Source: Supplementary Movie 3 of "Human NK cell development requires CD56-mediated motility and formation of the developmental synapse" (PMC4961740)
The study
The authors sort NK cell subsets from human blood, place them on EL08.1D2 cells, a mouse stromal cell line that supports human NK cell development in culture, and use live confocal microscopy and cell tracking to study how the two cell types interact.

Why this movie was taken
It is one of three matching movies, one for each blood NK subset (CD56bright, CD56dim, CD56neg). This one shows the CD56neg subset, defined as CD56low CD3- CD16+ CD57+ KIR+. Sorted, untreated NK cells were put on a layer of stromal cells about 4 h before imaging. Single greyscale panel, with no fluorescent marker evident in the frames supplied. The black dot or line is the manually drawn track of one NK cell, added by the authors. One frame every 30 s for 30 min; the printed clock reads min:s. The scale bar is probably 10 µm, as in the matching figure; the movie itself gives no value.

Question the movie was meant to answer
How does a CD56neg NK cell behave on the stromal cells over 30 min, and how much, if at all, does its position change?

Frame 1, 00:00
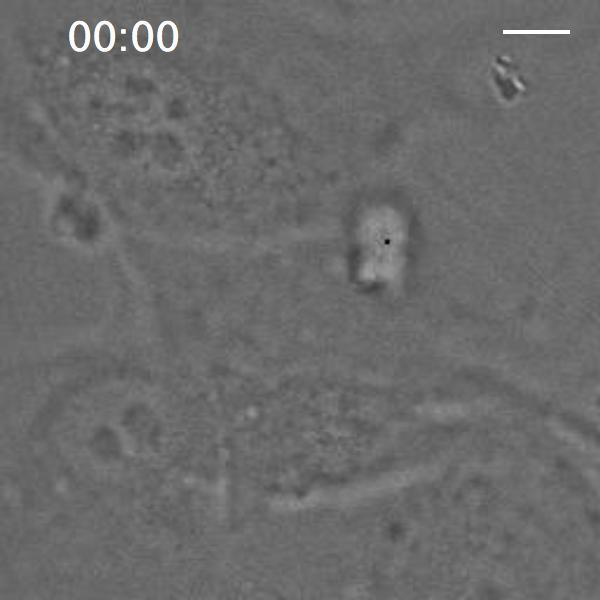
A mature human NK cell sits on a layer of living mouse stromal cells, and the experiment asks whether it stays put or crawls. The EL08.1D2 cells are spread so thin that transmitted light shows mainly their granular cytoplasm, their ridge-like borders and pale oval nuclei with dark spots that are probably nucleoli. The NK cell is compact and thick, so it stands out as a bright body with a dark rim. It is about 13 by 7 µm if the bar is 10 µm.

In other work, lymphocytes crawl by pushing actin out at the front, gripping the substrate through integrins such as LFA-1 and pulling up the rear with myosin II. Stromal cells can supply adhesion ligands and chemokines that either drive this cycle or hold the cell in place. CD16+ CD57+ KIR+ cells are terminally differentiated killers, so their motility on a stroma that supports NK development is an open question.

After about 4 h of contact, this cell is elongated rather than round, with a small irregular bulge at one end. That suggests a polarised, attached cell, but one frame cannot tell front from rear or show movement. The track is still a single point, the reference for any later displacement. The stromal cells look spread and intact.

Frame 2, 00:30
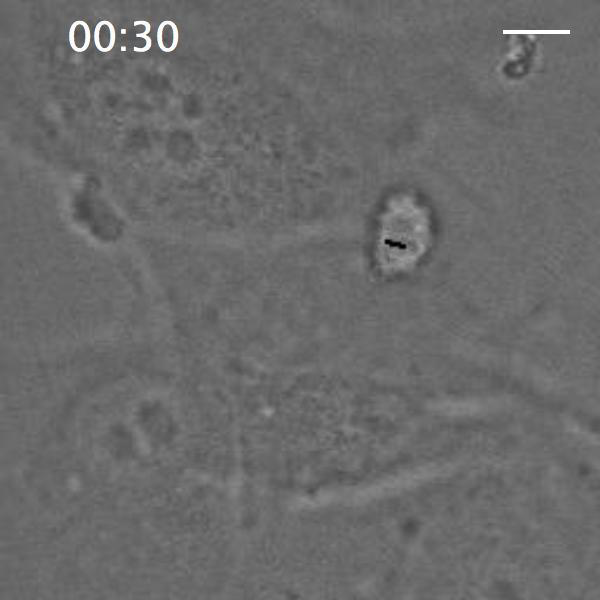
The NK cell reshapes its surface but barely travels over the stroma in these 30 s. Its track now shows a step of about 2.5 µm, yet the stromal nucleoli and borders shift by nearly the same amount in the same direction, so most of that step is drift of the whole field. Measured against the stroma, the cell body moves by roughly 1 µm, too little to separate crawling from a change of outline.

The cell goes from a blunt rectangle to a broader oval with a ragged edge, and the irregular bulge at its lower end is gone. This probably reflects cortical actin pushing out and myosin II pulling in small protrusions while adhesions hold the body in place. Focus also sharpened, so some of the new edge detail may have been there before. The bulge therefore looks short-lived rather than a stable front or rear, which weakens the earlier suggestion of a polarised cell.

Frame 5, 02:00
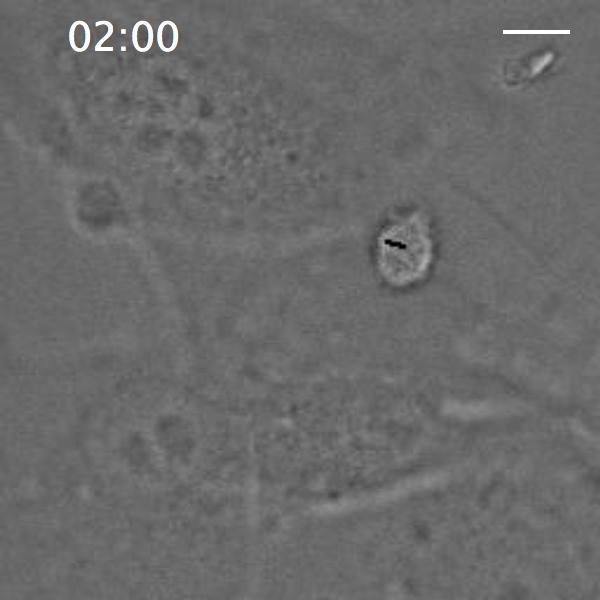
The NK cell contracts into a ball and then spreads again, so it is actively reshaping but still not crawling persistently. By 01:30 its upper end has drawn in and the 13 µm oval has become a nearly round body about 8 µm across. By 02:00 it has lengthened to about 12 µm, with a thin, pointed extension from that same upper end. The likely sequence is myosin II tension pulling in the cortex, then actin polymerisation pushing out a new protrusion; neither is labelled, and a tilt toward or away from the stroma could contribute.

Against the stromal nucleoli, which drift about 2 µm, the body has shifted only some 2 µm, and part of that is the changed outline. The track has not lengthened since 00:30, but it does not correct for drift. The extension points away from the body's slight shift, so it is not yet a productive leading edge; the cell may be probing while remaining attached.

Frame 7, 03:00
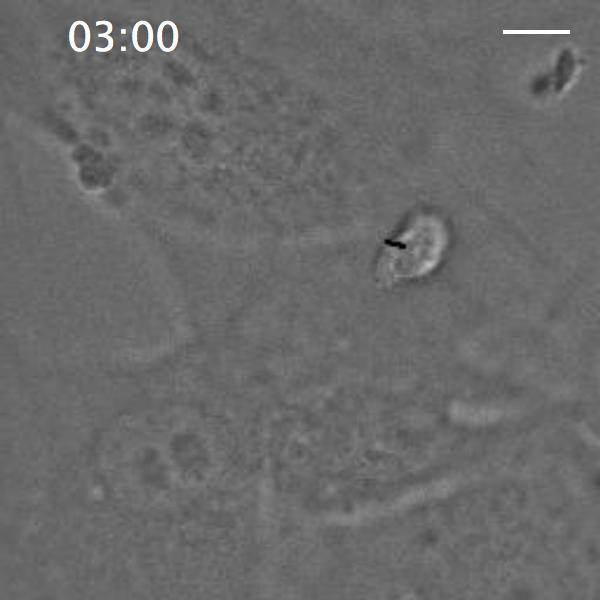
The NK cell rounds up once more and then stretches into a lopsided, polarised shape, still without clear travel. By 02:30 the body is nearly round, about 9 µm across, with a thin, curved process some 5 µm long on the side of the earlier extension. It could be a filopodium or a retraction fibre. By 03:00 that process is gone and the cell is about 14 µm long, with a thick, rounded end where the process stood and a thin, ragged end opposite. The thin end may be a trailing, still-attached tail or a newly spread lamella; without actin or adhesion labels, the shape cannot decide.

The body's centre has moved about 2 µm toward its thick end, leaving the unchanged track near one edge. Neighbouring stromal nucleoli shift 1–3 µm in different directions, so the layer is not the rigid reference assumed earlier, and active crawling remains unproven.

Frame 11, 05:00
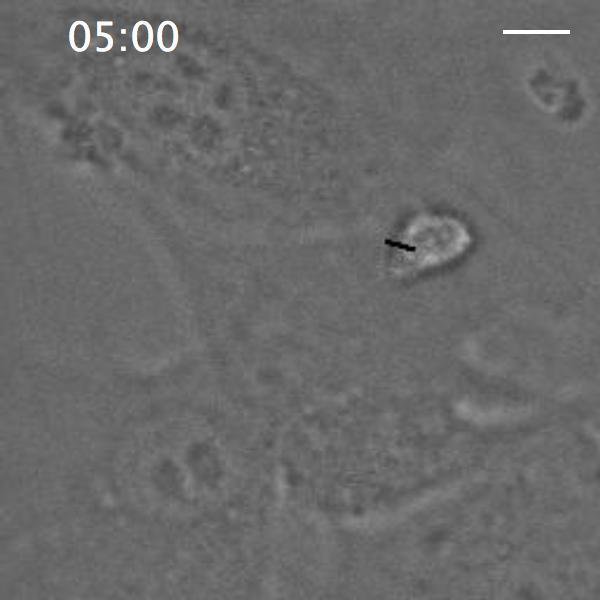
The NK cell keeps one polarity for the first time: its thin, ragged end holds its place while the opposite end reshapes and pushes outward. The body is compact at 03:30, broadens by 04:00, then turns angular with a small point facing away from the ragged end at 04:30. By 05:00 that side has smoothed into a blunt front, giving a teardrop about 13 µm long. The ragged end lasts throughout and shifts only about as far as nearby stromal nucleoli, so it is more likely an adherent tail than the newly spread lamella considered at 03:00.

Actin-driven protrusions are probably being tried at several points until one dominates, while integrin adhesions restrain the rear. The body's centre advances about 3 µm and the track lengthens by about 1.5 µm, but the stromal nucleoli shift 1.5–3 µm in roughly the same direction. Net movement over the stroma is therefore probably only 1–2 µm: stretching against an anchor, not yet sustained crawling.

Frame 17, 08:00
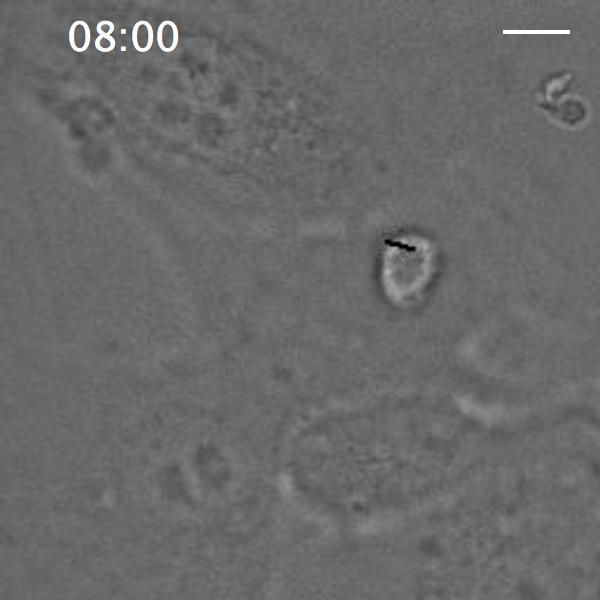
The NK cell gives up its forward stretch and collapses back onto its anchored end. At 05:30 the blunt front splits into short, uneven projections, then draws in, and by 07:00 the body is nearly round, about 9 µm across. It stays compact until 07:30, then lengthens by 08:00 into an oval of about 11 by 8 µm, its narrower end pointing well off the old axis.

The body's centre ends some 5 µm back, close to where the ragged end sat at 05:00. Nearby stromal nucleoli shift only about 1 µm and not in that direction, so drift cannot explain the recoil. The front probably failed to build lasting adhesions, so myosin II tension pulled the body toward its stronger grip. This supports the anchor but corrects the 05:00 reading of it as the tail of a lasting polarity: the axis was temporary.

The unchanged track misses this excursion. The recoil, about 6 µm over the stroma, is much larger than the 1–2 µm gained by the outward stretch, so the two do not cancel. The cell now sits roughly 5–7 µm from its first place among the stromal nuclei, on the side opposite the failed front.

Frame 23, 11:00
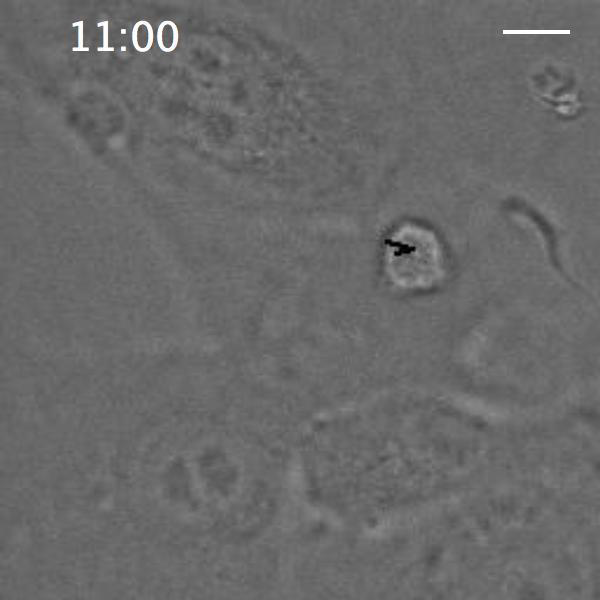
The NK cell probes one side after another, then reverses and spreads out, still without sustained crawling. It tapers to a point at its lower end by 08:30, then draws in to about 7 µm across with a short, blunt process on its flank at 09:00. That process disappears as a broad lobe extends from the lower end, clearest at 10:00, behind a notched waist. By 11:00 the lobe is gone and a wider, angular cell about 10 by 9 µm remains.

From 10:00 to 11:00 the lower edge withdraws about 4 µm while the opposite edge advances about 3 µm; nearby stromal nucleoli barely shift, so this is active. Myosin II probably emptied the failed lobe while actin spread the cell elsewhere, although tilt could also widen the outline.

The track doubles back by nearly 3 µm, fitting reversal rather than directed travel. A thin, curved structure about 9 µm away may be a stromal membrane ruffle, with no visible link to the NK cell.

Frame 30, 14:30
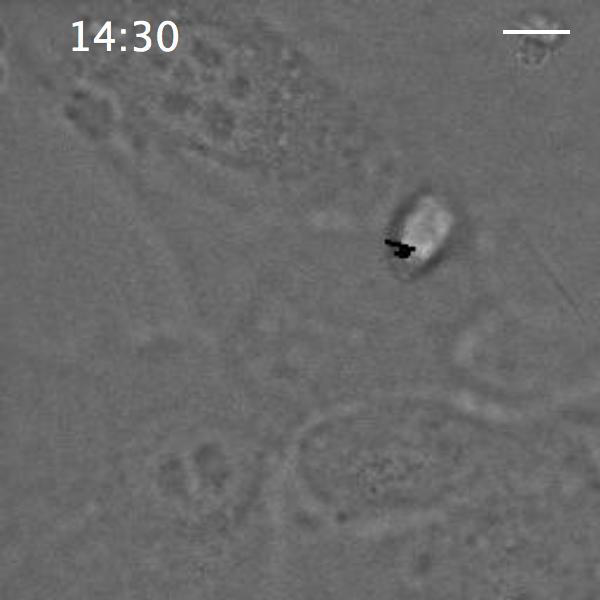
The NK cell passes through another rounded phase, tries competing protrusions, then settles into a single axis without leaving its site. By 11:30 it has drawn into a disc about 8–9 µm across, and at 12:00 a small point appears on one flank. By 13:00 the cell is angular, with a concave upper margin and a thin process; that process is lost by 13:30 as two lobes remain around a notch. These merge into a tilted oval by 14:00, which persists at 14:30.

Actin is probably driving rival fronts until cortical tension consolidates one. The upper edge ends about 4 µm further out, while a thin lower margin retracts only about 2 µm. Stromal nucleoli shift about 1 µm, so the body leans or stretches over a retained foothold. The track gains only a tight cluster and misses this lean.

The nearby curved structure loses its thick, folded part by about 12:30 and leaves a faint, straight line that is still there at 14:30. That fits a stromal edge ruffle folding back flat, or a fibre straightening, although a focus change could contribute.

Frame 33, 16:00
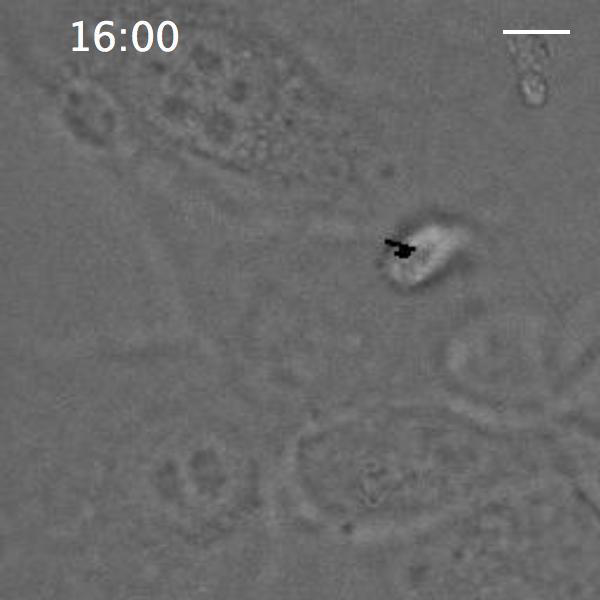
The NK cell takes back the lean it had at 14:30, moving its bulk onto the foothold it had kept. At 15:00 the upper end sprouts a small point while the thin lower margin turns ragged, and by 15:30 the whole outline is angular, with a projection and a side lobe. By 16:00 these have gone. The upper edge has withdrawn about 4 µm, the lower margin is thick and rounded, and the smooth body lies along a new, flatter axis, tapering at its far end.

The body's centre returns about 3 µm while stromal nucleoli shift only about 1 µm, so this is the cell's own recoil. Myosin II tension probably emptied the poorly anchored end and pushed cytoplasm into the attached margin, although tilt could also change its apparent thickness. The sequence supports the retained foothold but shows that the 14:30 axis was only temporary. The unchanged track misses the excursion.

At the field's edge, the small, two-lobed granular body present since the first frame comes back into view after slipping partly out. It is about 11–12 µm long and keeps turning, so it is probably a loose small cell, a pair of cells or a fragment rather than a stromal process; it shows no contact with this NK cell.

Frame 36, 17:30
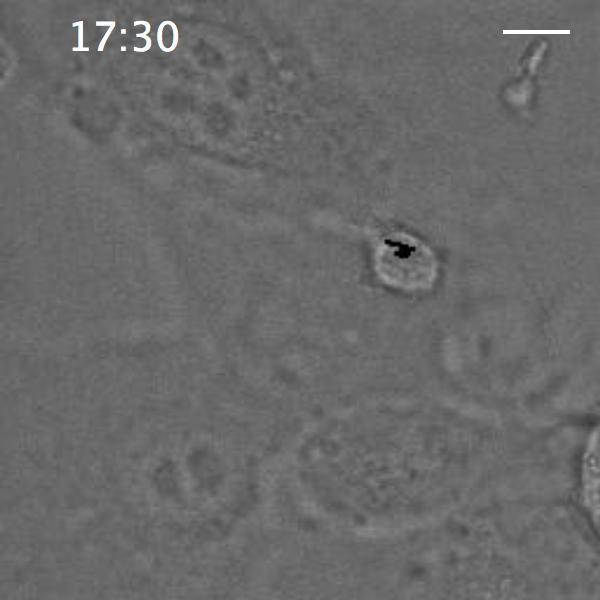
The NK cell drops its elongated shape, draws fully onto its foothold and begins testing the opposite side. By 16:30 the tapered end has gone and the 13 µm body is a disc about 9 µm across. A thin process some 3 µm long projects from the far side by 17:00. By 17:30 the cell is a blunt oval with faint, angular margins on that side, abutting a pale stromal ridge that was already there.

The body's centre shifts about 3.5 µm while stromal nucleoli mostly move 1 µm or less, so this is mainly active recoil. Cortical myosin II probably retracted the weakly held end before actin built new probes, which may be feeling along the ridge. The new probes point the same way as the recoil, so the shift could continue in that direction. The unchanged track still lies within the cell.

The two-lobed granular body noted earlier turns until one lobe looks like a slim rod beside a bulb, as a loose, tumbling body would. A thick, granular cell edge also enters beside the lower stromal cell; its identity is unclear.

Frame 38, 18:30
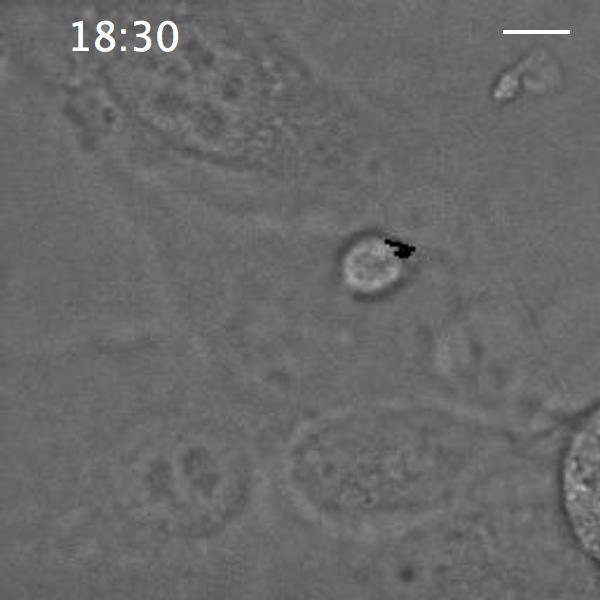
The NK cell shifts its whole body toward the side it had begun to probe, carrying on in the direction it took after 16:00. At 18:00 it is angular, with a blunt upper lobe and a thin process about 3 µm long from its lower corner on that side. By 18:30 both projections are gone and the cell is a smooth, nearly round body about 9 µm across.

Its leading and trailing edges each move about 5 µm, against roughly 1 µm of stromal drift in the same direction, so this is translocation rather than stretching. Together with the shift before 17:30, the centre has gone 7–8 µm over the stroma since 16:00, or about 3 µm/min. In other work, activated human T cells crawl on ICAM-1 at about 5 µm/min (PMC3428288), so this is a short bout of slow crawling. The new process probably gripped while myosin II released and pulled in the rear. This weakens the idea of one fixed foothold, and the process did not follow the stromal ridge. The unchanged track now lies at the trailing edge, and a reversal could still cancel the move.

The cell entering beside the lower stroma shows a large, convex, granular edge, probably a rounded stromal cell; mitotic rounding or detachment could explain it. One lobe of the distant granular body now looks like a pale fan, as it continues to tumble.

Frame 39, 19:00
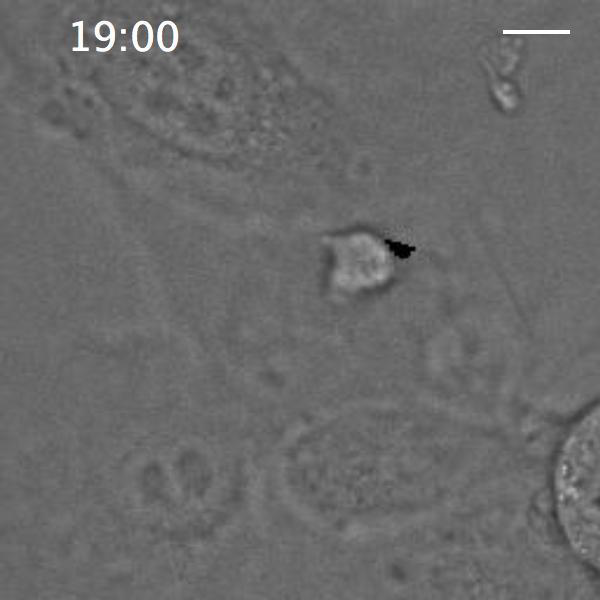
The NK cell keeps the ground it gained at 18:30 and spreads two new protrusions on its leading side, so the step has not been cancelled. The round body becomes angular, with two pointed corners about 9 µm apart and a concave margin between them. In other cells, such an inward arc often forms where a contractile actomyosin cortex is stretched between two adhesive points. These corners may likewise be gripping, or they may be rival fronts that have not yet been resolved.

The opposite edge stays rounded and advances only about 1–1.5 µm, while the stromal nucleoli drift about 1 µm in the same direction. Translocation has therefore largely paused, and most of the leading-side gain is spreading. The track gains only a small segment within its cluster and now touches the trailing edge.

The large granular cell moves in little beyond drift. The distant granular body narrows its fan and swings it around a nearly fixed bulb, so it may be tethered there; active movement or passive pivoting could both explain this.

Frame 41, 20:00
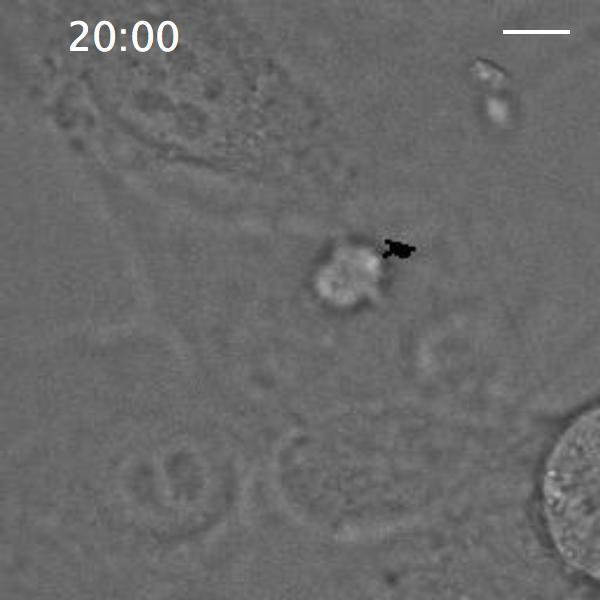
The NK cell withdraws both leading corners without another step, then begins protruding from its former rear. By 19:30 the angular body has drawn into a smooth, nearly round form about 8 by 9 µm, so the corners were brief, competing probes rather than lasting anchors. Cortical myosin II probably pulled them in. By 20:00 the outline is lobed again, with a blunt bulge and a small point 1–2 µm long on the side opposite the lost corners, suggesting that actin assembly has moved there.

The body's centre shifts about 2.5 µm, but stromal nucleoli drift 1–2 µm in an overlapping direction. Just under 2 µm remains, mostly sideways to the 18:30 step, so that step is neither extended nor clearly reversed. The track's new 1 µm spur includes drift.

The distant granular body's bulb moves about 2 µm by 19:30, weakening the tether idea. By 20:00 its two lobes look separate, probably because the link between them has gone out of focus as the body turns, since both lobes have been visible from the start.

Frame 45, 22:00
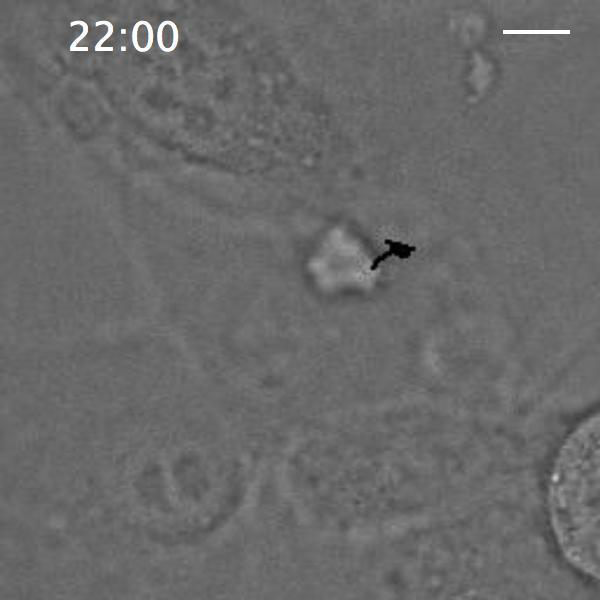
The NK cell tries another run of short-lived fronts and ends broader and many-cornered, holding the ground it gained at 18:30 and adding a little. At 20:30 the bulge on its former rear is reduced to a tapered tip, and the body leans away from it as an oval about 11 by 8 µm. That bulge did not become a new front. By 21:00 the cell is compact with a small peak on its upper side, by 21:30 it widens into an angular shape, and by 22:00 it shows several corners around a concave lower margin. Cortical tension is probably clearing each weak protrusion while actin starts others, with none becoming dominant.

The body's centre ends about 2 µm nearer the upper stromal cell, while the nucleoli drift about 1 µm against the direction of the 18:30 step. The cell does not go back with them, so it gains nearly 3 µm over the stroma, about 2 µm of it along that direction; changed outline accounts for part. The track grows by about 2–3 µm but heads differently, following the cell's margin rather than its centre.

The two lobes of the distant granular body move some 6 µm at similar spacing, as expected if they are linked.

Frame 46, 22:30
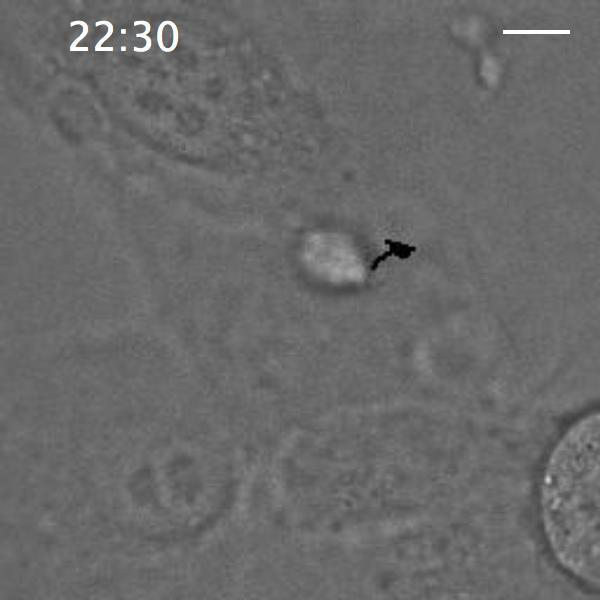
The NK cell resolves its many corners into one axis without moving over the stroma. The upper peak is gone and the concave lower margin has filled in, leaving a smooth oval about 11 by 7–8 µm with one blunt, narrower end. That end lies where a lower corner stood at 22:00 and has kept its place relative to the stroma. It may therefore be an adhesive point that survived while cortical tension cleared the weaker corners, although this could be coincidence over 30 s. The brighter, more even body fits cytoplasm gathering into a thicker cell, but a focus change could add to it.

The body's centre shifts just under 2 µm, and stromal nucleoli and the large granular cell drift about 1–1.5 µm the same way, so little active movement remains. The unchanged track now lies just outside the narrow end, mostly because of drift.

The two lobes of the distant granular body now almost touch, which fits a link between them.

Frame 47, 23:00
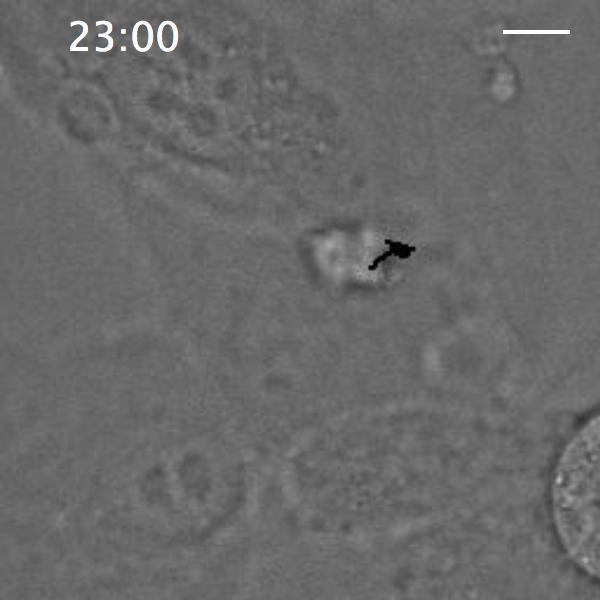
The NK cell leaves its compact oval and spreads a new protrusion from its blunt, narrow end, back toward the ground it left at 18:30. Its far edge moves only about 1.5 µm, the same distance and direction as the stromal nucleoli and the large granular cell, so that side holds its place on the stroma. The narrow end advances about 5 µm, or some 4 µm beyond drift, as a faint, ragged flap, while a notch opens in the upper margin.

Actin assembly has probably thinned and extended this end. That makes it an active front, and an adhesive point there remains possible but unproven. The patchier body fits cytoplasm spreading out, though tilt or focus could contribute. Without rear retraction this is stretching, not a return step. The track is almost unchanged and overlaps the cell again through drift and spreading.

The distant granular pair now looks like a bulb with a faint cap, further favouring a link.

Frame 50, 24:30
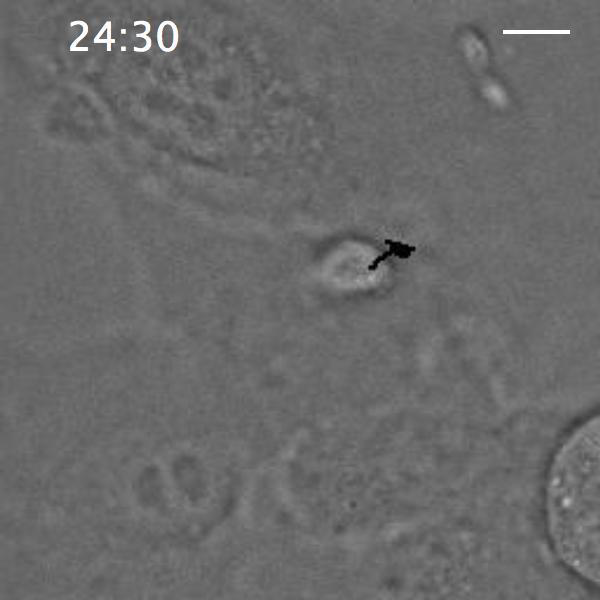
The NK cell withdraws the flap within 30 s, so this front becomes another failed probe rather than the start of a return step. By 23:30 the notch has filled and the cell is a smooth oval about 11 by 8 µm; the flap's end has pulled back about 3 µm, while the opposite edge moves less than 1 µm. Weak adhesion at the flap and cortical myosin II tension could produce this recoil. At 24:00 that opposite edge draws in about 1.5 µm toward the old front, and by 24:30 the cell is a rounder oval. A darker centre inside a bright rim could reflect flattening, though focus may have changed too.

The body's centre ends within about 1–2 µm of its 23:00 position, while stromal nucleoli drift up to 1 µm. The track does not lengthen, consistent with staying in place despite constant reshaping.

The two lobes of the distant granular body now join at a narrow waist, so they are parts of one linked body.

